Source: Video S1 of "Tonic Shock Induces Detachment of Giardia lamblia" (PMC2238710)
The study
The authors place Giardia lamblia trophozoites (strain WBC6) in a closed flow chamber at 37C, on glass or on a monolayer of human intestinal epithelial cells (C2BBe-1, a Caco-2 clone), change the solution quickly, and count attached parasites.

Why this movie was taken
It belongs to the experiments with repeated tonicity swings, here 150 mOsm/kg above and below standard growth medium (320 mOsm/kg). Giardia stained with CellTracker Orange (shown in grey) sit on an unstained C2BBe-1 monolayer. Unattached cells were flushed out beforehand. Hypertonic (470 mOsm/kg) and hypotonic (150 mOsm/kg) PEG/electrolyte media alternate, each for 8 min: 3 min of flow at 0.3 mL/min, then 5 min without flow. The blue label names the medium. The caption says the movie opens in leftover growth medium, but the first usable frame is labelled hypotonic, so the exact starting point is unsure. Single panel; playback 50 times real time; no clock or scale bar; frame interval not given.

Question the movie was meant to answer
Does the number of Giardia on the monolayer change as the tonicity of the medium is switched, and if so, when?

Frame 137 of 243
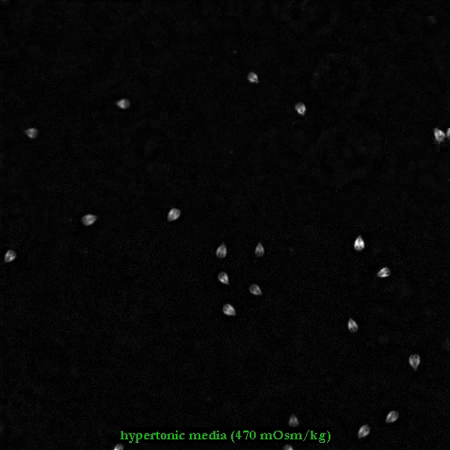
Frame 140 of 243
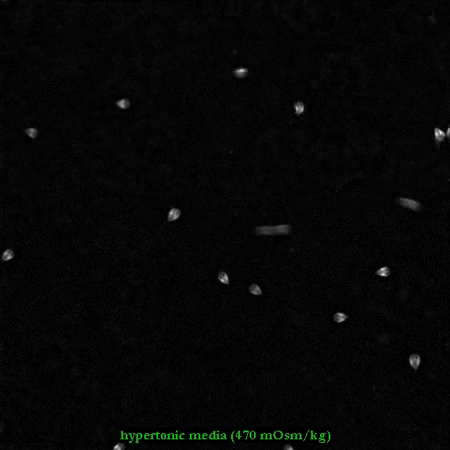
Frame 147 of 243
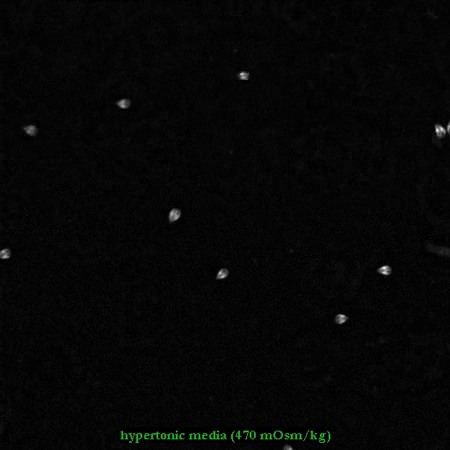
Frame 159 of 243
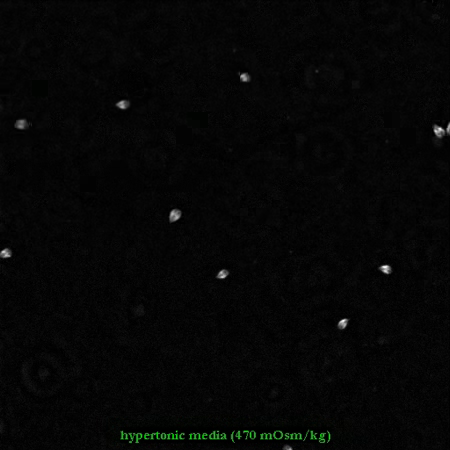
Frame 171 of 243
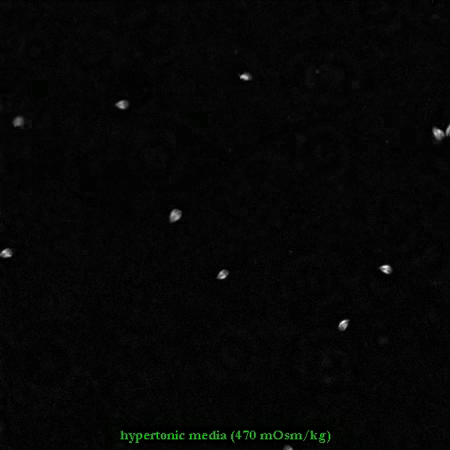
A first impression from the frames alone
Some holders swing like weathervanes as flow starts and stops. Seen: the lower-right holder is steeply oriented at 137. It lies almost along the current at 139-147, turns oblique as drifting bodies slow (152-173), then lies along the current again at 176-178, when flow has probably restarted, and is gone by 181. During the hypertonic flow phase several other survivors also lie roughly along the leftward drift. The central-group survivor turns from oblique to nearly parallel by 181, just before it is lost. Inference: the disc may pass through a state that resists lift-off but rotates freely, so drag turns the body about it. Heading would then report both flow and a loosened seal. Earlier notes treated these pivots as separate events, mostly self-driven. Counterexample: the right-hand holder stays aligned in still medium and turns oblique at 183.

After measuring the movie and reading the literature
One loosened Giardia swings with the current
Of five Giardia followed closely when pumping restarted after a salt shock, one clearly swung out of line with the current when it stopped and back when it resumed; the others did not repeat this, so it is a single case and its cause is untested.

Giardia normally holds on with a ventral disc under its broad front half. The first reader proposed that survivors of tonic shock enter a state in which the disc resists lift-off but lets the body swing like a weathervane. The tests that would show this (same-tonicity pump pulses, blocked flagella, a labelled disc) are absent, and the population test that could be run came out against it. What remains is one cell, one cycle.

The current runs right to left. The lower-right cell lies along it during flow (tail heading 3 degrees), turns to 53 degrees once flow stops, and is back at 11 degrees from frame 176. That 43-degree step compares with a still-phase maximum of 12, and its image patch was refreshed every frame. At the same frame 3 of 5 measurable holders step downstream beyond their own still-phase range, one frame before the next medium's label; it is the largest such median step in the movie. Drag is the simplest inference. The cell is gone by 180.

The other holders do not repeat it. The right-hand holder aligns during flow but does not spring back, and its turn at 176 is within its noise. The central survivor flips about 90 degrees with flow already on. The left neighbour does not swing, and the uppermost cell is too macroblocked to measure. At the hypertonic start 6 of 18 cells turned toward the axis and 6 away; at the next start 0 of 4 turned. Alignment was 0.28 before any shock and did not rise with flow. Around 182, in presumed flow, five cells shifted a median 2.4 px upstream, which drag alone does not explain. Non-swinging cells are lost too. In Video S2, 2 of 2 tracked cells on glass turn back and forth about a nearly fixed disc in opposite senses, so turning need not mean a loosened seal.

The mechanism also looks different from the one proposed. The lower-right cell's fitted pivot is tailward with the tail upstream; the right-hand holder's is headward with the tail downstream. A posterior hold is therefore possible in that one cell, but the fit shifts between windows, tilt biases it, and it is untested.

The paper already says that at ten times this flow cells 'first oriented upstream into the flow' and then detached, data not shown, and that 0.3 mL/min 'did not perturb attached cells'. Fig 6 plots counts only. Later work has the tail off the substrate in normal attachment and weaker flange contacts giving more displacement under flow. I call this a single new case of a known kind.

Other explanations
1) Self-driven turning about the disc. For: 2 of 2 tracked cells in Video S2 do so; 11 of 26 cells turned more than 15 deg within the first hypotonic still phase; upstream moves at 181-183. Against: the lower-right cell's steps match flow off and on. 0.6 for the right-hand and central cells, 0.2 for the lower-right cell.
2) Osmotic shape or tonicity response. For: aspect ratio rises in still hypertonic medium and falls at 176. Against: 176 precedes the label, thresholded area 106 to 104 px. Label against real arrival is unknown. 0.15 for the 176 step.
3) Monolayer, stage or focus shift at pump start. Against: (174,214) moved 0.2 px and kept brightness (163 to 156) while the lower-right cell dimmed 209 to 147. Local monolayer deformation not excluded. 0.1.
4) Codec artefact. Real for the uppermost cell; a partial refresh does fall on 176, but the lower-right patch was updated every frame. Below 0.05 for that cell.
5) Chance selection: one cell chosen after looking, one cycle. Its 43 deg step is 3.6 times its largest still step. 0.15.
These overlap and are not meant to sum to one.

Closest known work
Nearest: PMC2238710 (opened). Same: attached Giardia orient to flow before detaching. Differs: it states head upstream at 3 mL/min or more; here the flow is 0.3 mL/min after tonic shock on a monolayer. What is left as new: 1 cell that relaxed at rest and realigned, with head downstream and a tailward fitted pivot.
PMC3150270 (opened, passages): stepwise attachment; tail does not contact the substrate during attachment; anterior flagella proposed to drive rotation; laminar-flow shear assay. No heading against flow in the passages read.
PMC9089883 (opened, passages): Flangin-depleted cells are displaced more often and faster under flow. No flow-off relaxation or tail pivot in the passages read.
PMC8986099 (abstract only): disc regions that permit or exclude fluid; orientation not mentioned.
Only 5 searches of titles and abstracts were made, so absence from the literature is not established.

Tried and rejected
Population flow alignment by phase: no rise tied to flow; 0.28 before any shock, and the late high values rest on 5-7 cells including still medium. Per-cell turning at phase changes against within-phase nulls: 6 toward, 6 away of 18 at the hypertonic start; 0 of 4 at the next. Pivoting as a predictor of loss: not discriminating, since the non-swinging (174,214) cell was also lost after 185 and the left neighbour lasted to 243. Downstream step at labels 51, 82, 130, 224: none comparable. Lower-right tracking first failed from a wrong seed, redone in a check. First Video S2 segmentation failed, redone by disc-centred darkness.

